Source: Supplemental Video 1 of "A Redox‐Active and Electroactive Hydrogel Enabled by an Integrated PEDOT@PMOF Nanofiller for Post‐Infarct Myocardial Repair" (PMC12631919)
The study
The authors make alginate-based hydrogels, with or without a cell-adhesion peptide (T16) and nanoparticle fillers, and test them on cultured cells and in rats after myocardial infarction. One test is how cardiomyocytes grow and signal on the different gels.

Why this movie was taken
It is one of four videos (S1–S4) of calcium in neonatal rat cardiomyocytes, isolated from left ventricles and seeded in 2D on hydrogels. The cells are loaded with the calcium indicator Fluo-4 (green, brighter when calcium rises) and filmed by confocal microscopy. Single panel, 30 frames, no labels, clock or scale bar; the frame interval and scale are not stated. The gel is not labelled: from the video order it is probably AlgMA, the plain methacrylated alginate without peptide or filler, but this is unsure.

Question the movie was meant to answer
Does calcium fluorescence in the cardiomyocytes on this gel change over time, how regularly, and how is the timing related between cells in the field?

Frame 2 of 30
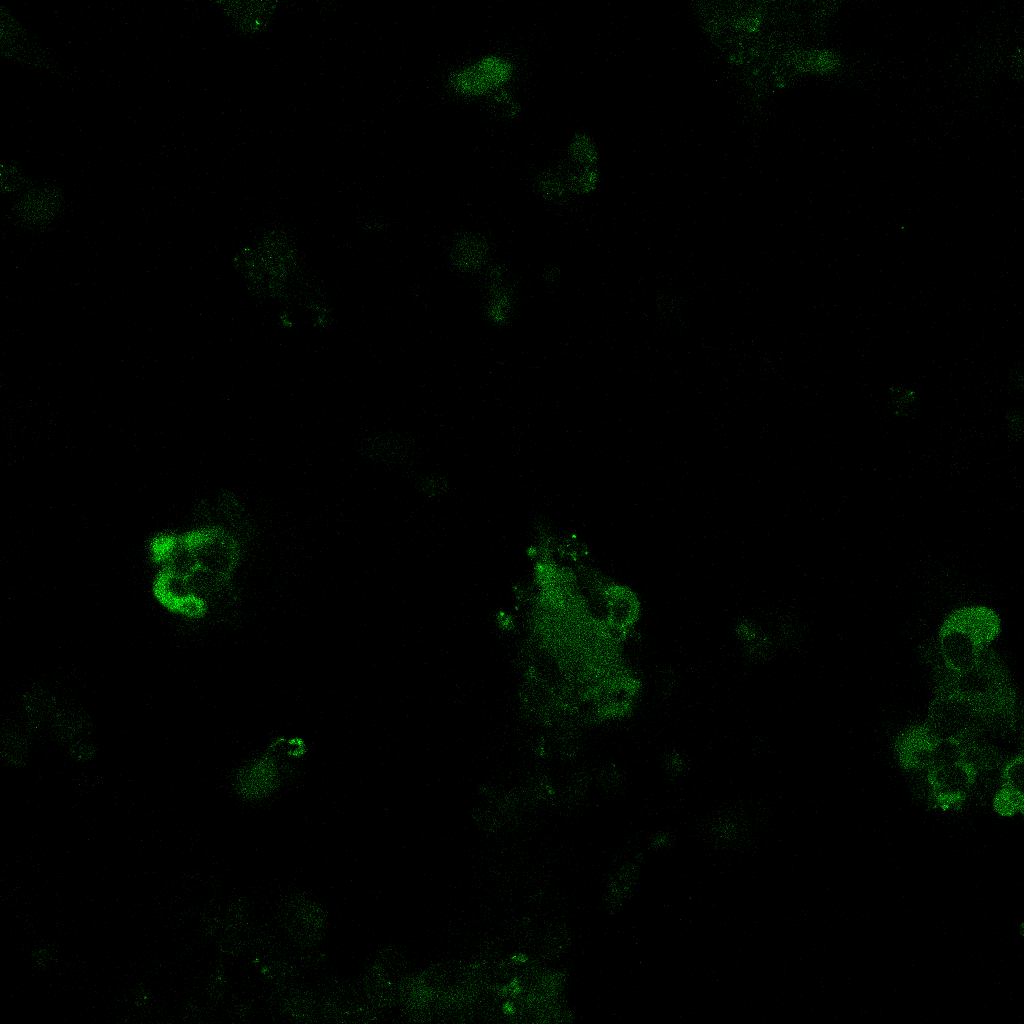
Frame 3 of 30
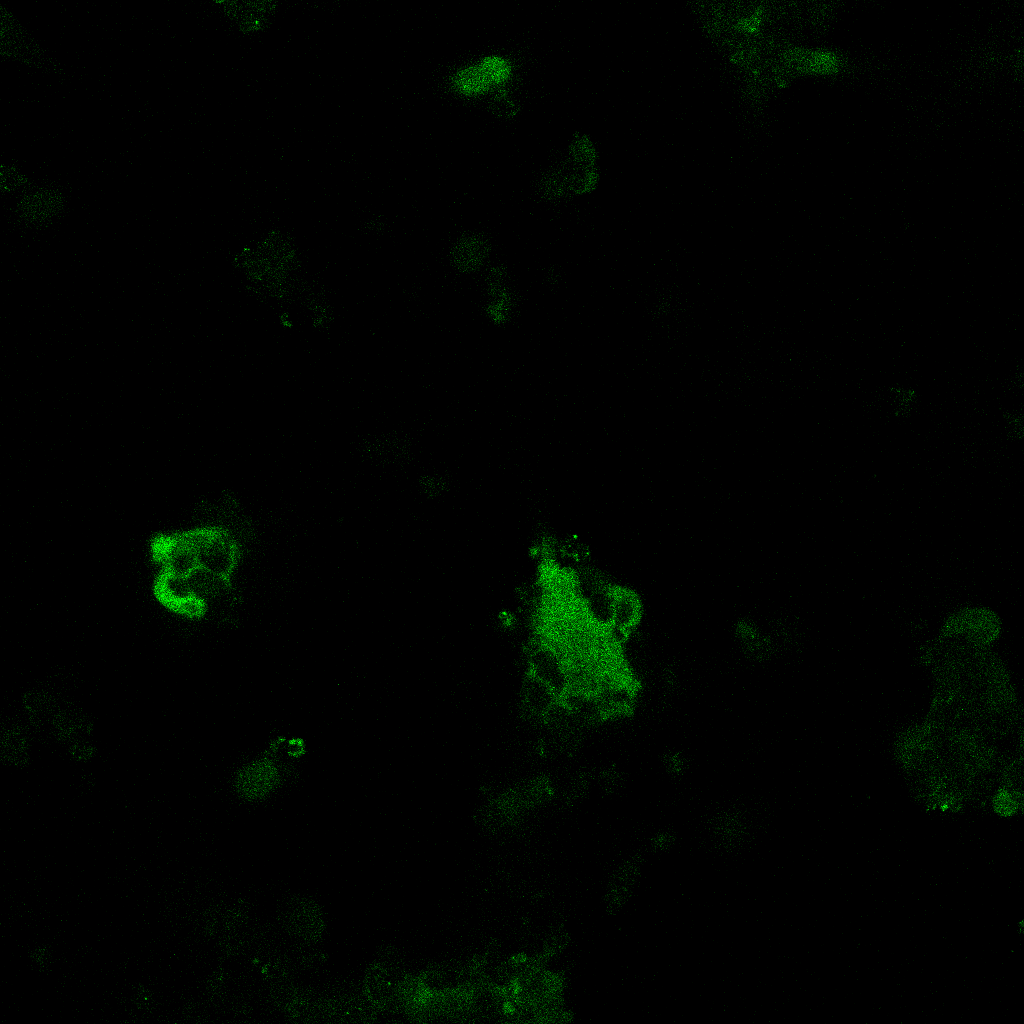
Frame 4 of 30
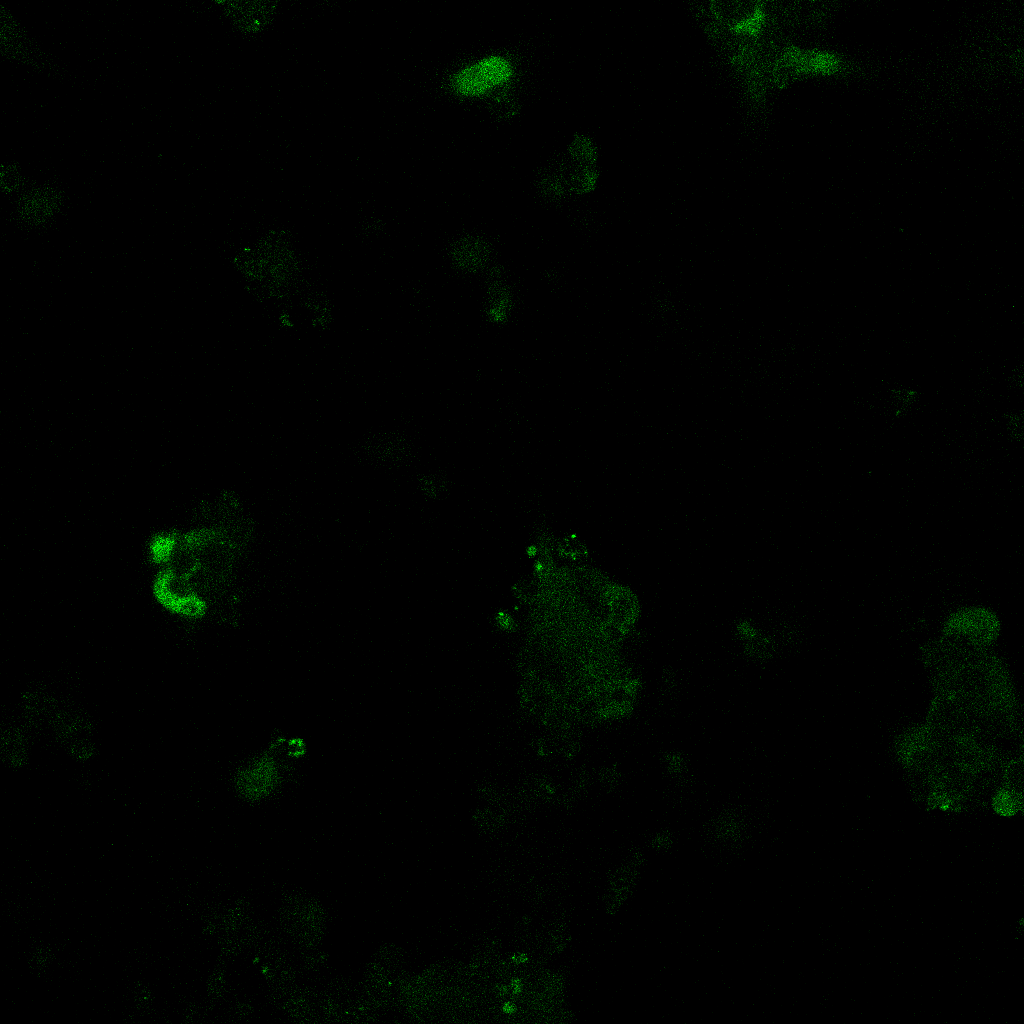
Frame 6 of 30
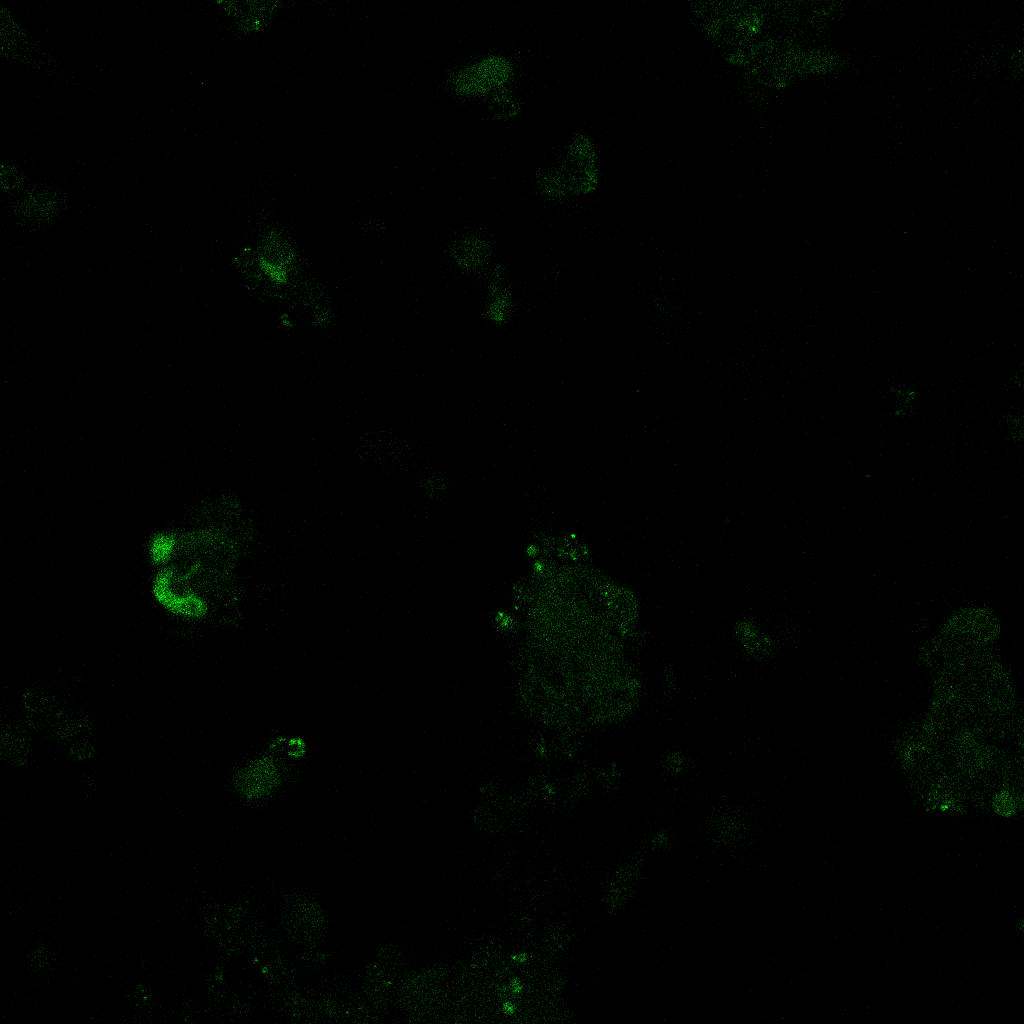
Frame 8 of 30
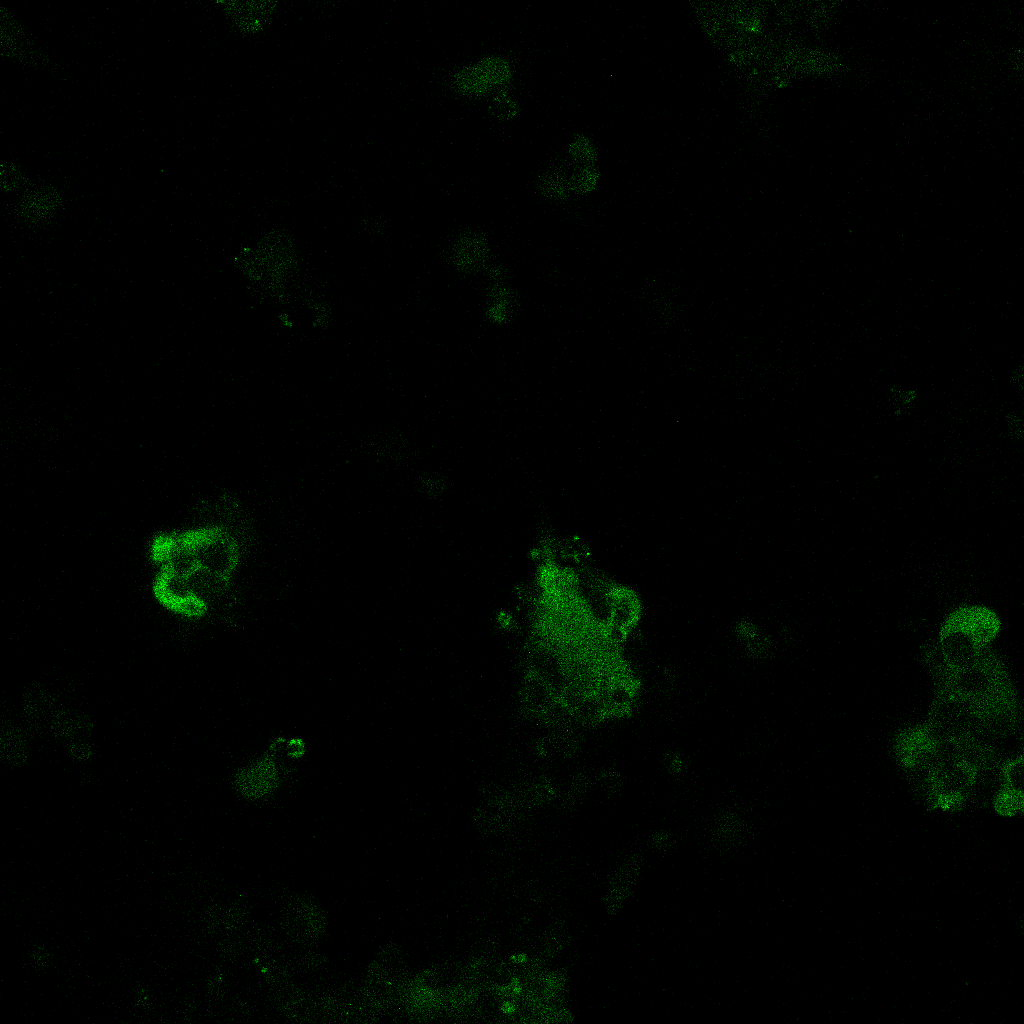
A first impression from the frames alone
Clumps separated by apparently bare gel follow one shared series of calcium beats. Seen: the left, central and right clumps brighten within the same frame in 2, 8, 11, 22 and 27 and rest together in 5-7, 13, 20-21 and 25-26. In frame 23 the left and central onsets fall on almost the same scan line. Read in scan order, the bottom and upper-right groups fit the same beats. Known: gap-junction coupling needs cell contact or relay cells, and heart cells can also entrain through a shared deformable substrate. Inference: either thin, out-of-plane or poorly loaded cells bridge the gaps, or contraction pulls on the gel and entrains the neighbours. Sharing both the beats and the irregular rests makes chance agreement of independent pacemakers unlikely. If the route is mechanical, synchrony on these gels would not by itself report electrical coupling or a filler's conductivity.

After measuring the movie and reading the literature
Separate heart-cell clumps share one beat series
In one movie, probably of the plain gel, at least five of six groups of heart cells that look separate follow one irregular series of calcium beats and pauses, although the paper calls this gel asynchronous; what links the groups is not known.

What is untested comes first. No drug, z-stack or strain measurement exists, so the route of coupling is unknown. There is one movie per gel, and the image of Figure S16 could not be opened.

The field is shown in Figure 3h as AlgMA. Its clumps look like islands on bare gel. The first reader saw them follow one series of beats, and the pixels agree: left, central and right are raised together in frames 2, 8, 11, 22 and 27 and rest together in 5-7, 13, 20-21 and 25-26. The image is scanned top to bottom, so clumps at different heights are sampled at different times. With that corrected, one series of 14 beats in short bursts fits the groups. Beats found without a group predict it for 5 of 6 groups (R2 0.75-0.94; nulls at most 0.39). Bottom failed (0.32, null 0.40). A hand-seeded series predicts it (0.98), but the seeds had used all groups. Independent of the fit, upper-right onsets follow an already lit bottom group in all three cases caught.

The groups are not simultaneous. Right is dark while left and central are bright in frames 3 and 23 and lights part-way in frame 16, a lag of about 0.3 frame. One active cell in the field ignores the series. This suggests propagation, an inference.

Hidden coupled cells are the likeliest link. A dim strand from central to bottom beats with them, but nothing is visible between left and central, and the lags far exceed the milliseconds measured through fibroblasts. Mechanical entrainment has precedent without contact. Objects touching clumps do shift after beats, by contraction or by brightening; debris farther away shows no clear movement, in a weak test.

The paper calls AlgMA asynchronous and the conductive gel synchronous. All three AlgMA traces match regions other than those circled, and trace 2 is a cell near row 70 (r 1.00). Comparing it frame by frame with clumps near row 600 contributes to the apparent asynchrony. A one-frame shift recovers only part (0.09 to 0.57 and -0.03 to 0.39). Raw correlations of the regions are similarly poor here (0.02, 0.68, -0.03) and on the conductive gel (-0.04, 0.49, 0.25).

In the other movies a held-out shared series is clear in S3 (8 of 8 regions), partial in S2 (3 of 5 strong) and S4 (3 of 7). I claim only that this field is not asynchronous as described. Whether the gels differ in synchrony cannot be judged from these traces.

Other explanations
1. Mechanical entrainment through the gel (about 20%). For: non-touching spheroids synchronise mechanically, with irregular beating and temporary arrest (PMC8313529); objects touching beating clumps shift early after a beat (debris at central's top 1.2, 1.8 px; at its left 0.8, 1.5 px; near bottom 1.5, 1.1 px; central itself 1.0, 2.0 px; left 0.5, 0.5 px), which could be contraction or just neighbouring brightening. Against: two debris ROIs away from clumps move only about 0.2 px more early than late, within scatter (n 3 and 7); one in-field active cell does not follow. The test is weak: an imposed 1 px shift was read as 0.7-1.3 px.
2. Common external drive such as medium or stage disturbance (about 8%): fits shared pauses; lags and the non-follower argue against it.
3. Diffusible signal (about 3%): left and central onsets lie about 12 scan lines apart, too fast across roughly 90 um (scale read from Figure 3h).
4. Chance agreement of independent pacemakers (about 3%): 5 of 6 groups exceed nulls; bottom did not.
5. Illumination or display artefact (about 1%): onset edges differ between clumps, an inactive cell stays flat.

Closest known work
Nearest opened: PMC3123623, cardiomyocytes joined by fibroblasts synchronise with slowed conduction and occasional loss of synchrony. Same: relayed coupling. Differs: built networks, visible relay cells, ms delays.
PMC8313529 (opened): non-touching cardiac spheroids synchronise mechanically, with irregular beating and temporary arrest. Same: shared pauses without contact. Differs: common plate, human spheroids. It cites Nitsan 2016, which I did not open.
PMC517946 and PMC8178324: abstracts only.
PMC12631919 (source, opened): same movie, opposite conclusion.
Left as new: the shared burst-and-pause series with lags in this movie, and the finding that Figure 3h's AlgMA traces come from other regions than labelled and were compared without scan timing. Coupling between clumps itself is not new.

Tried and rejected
Right simultaneous with central: rejected, it lags. Shared beats for the upper-left cell: rejected. Automatic held-out prediction of bottom: failed twice. S4 held-out test: failed for 4 of 7 regions. Beat-locked gel motion: undecided, underpowered and confounded by brightening (a check errored). Fluorescent bridge between left and central: none above background. Saturation and lamp flicker: rejected. A check timed out before the main movie, redone in 32 and 39.

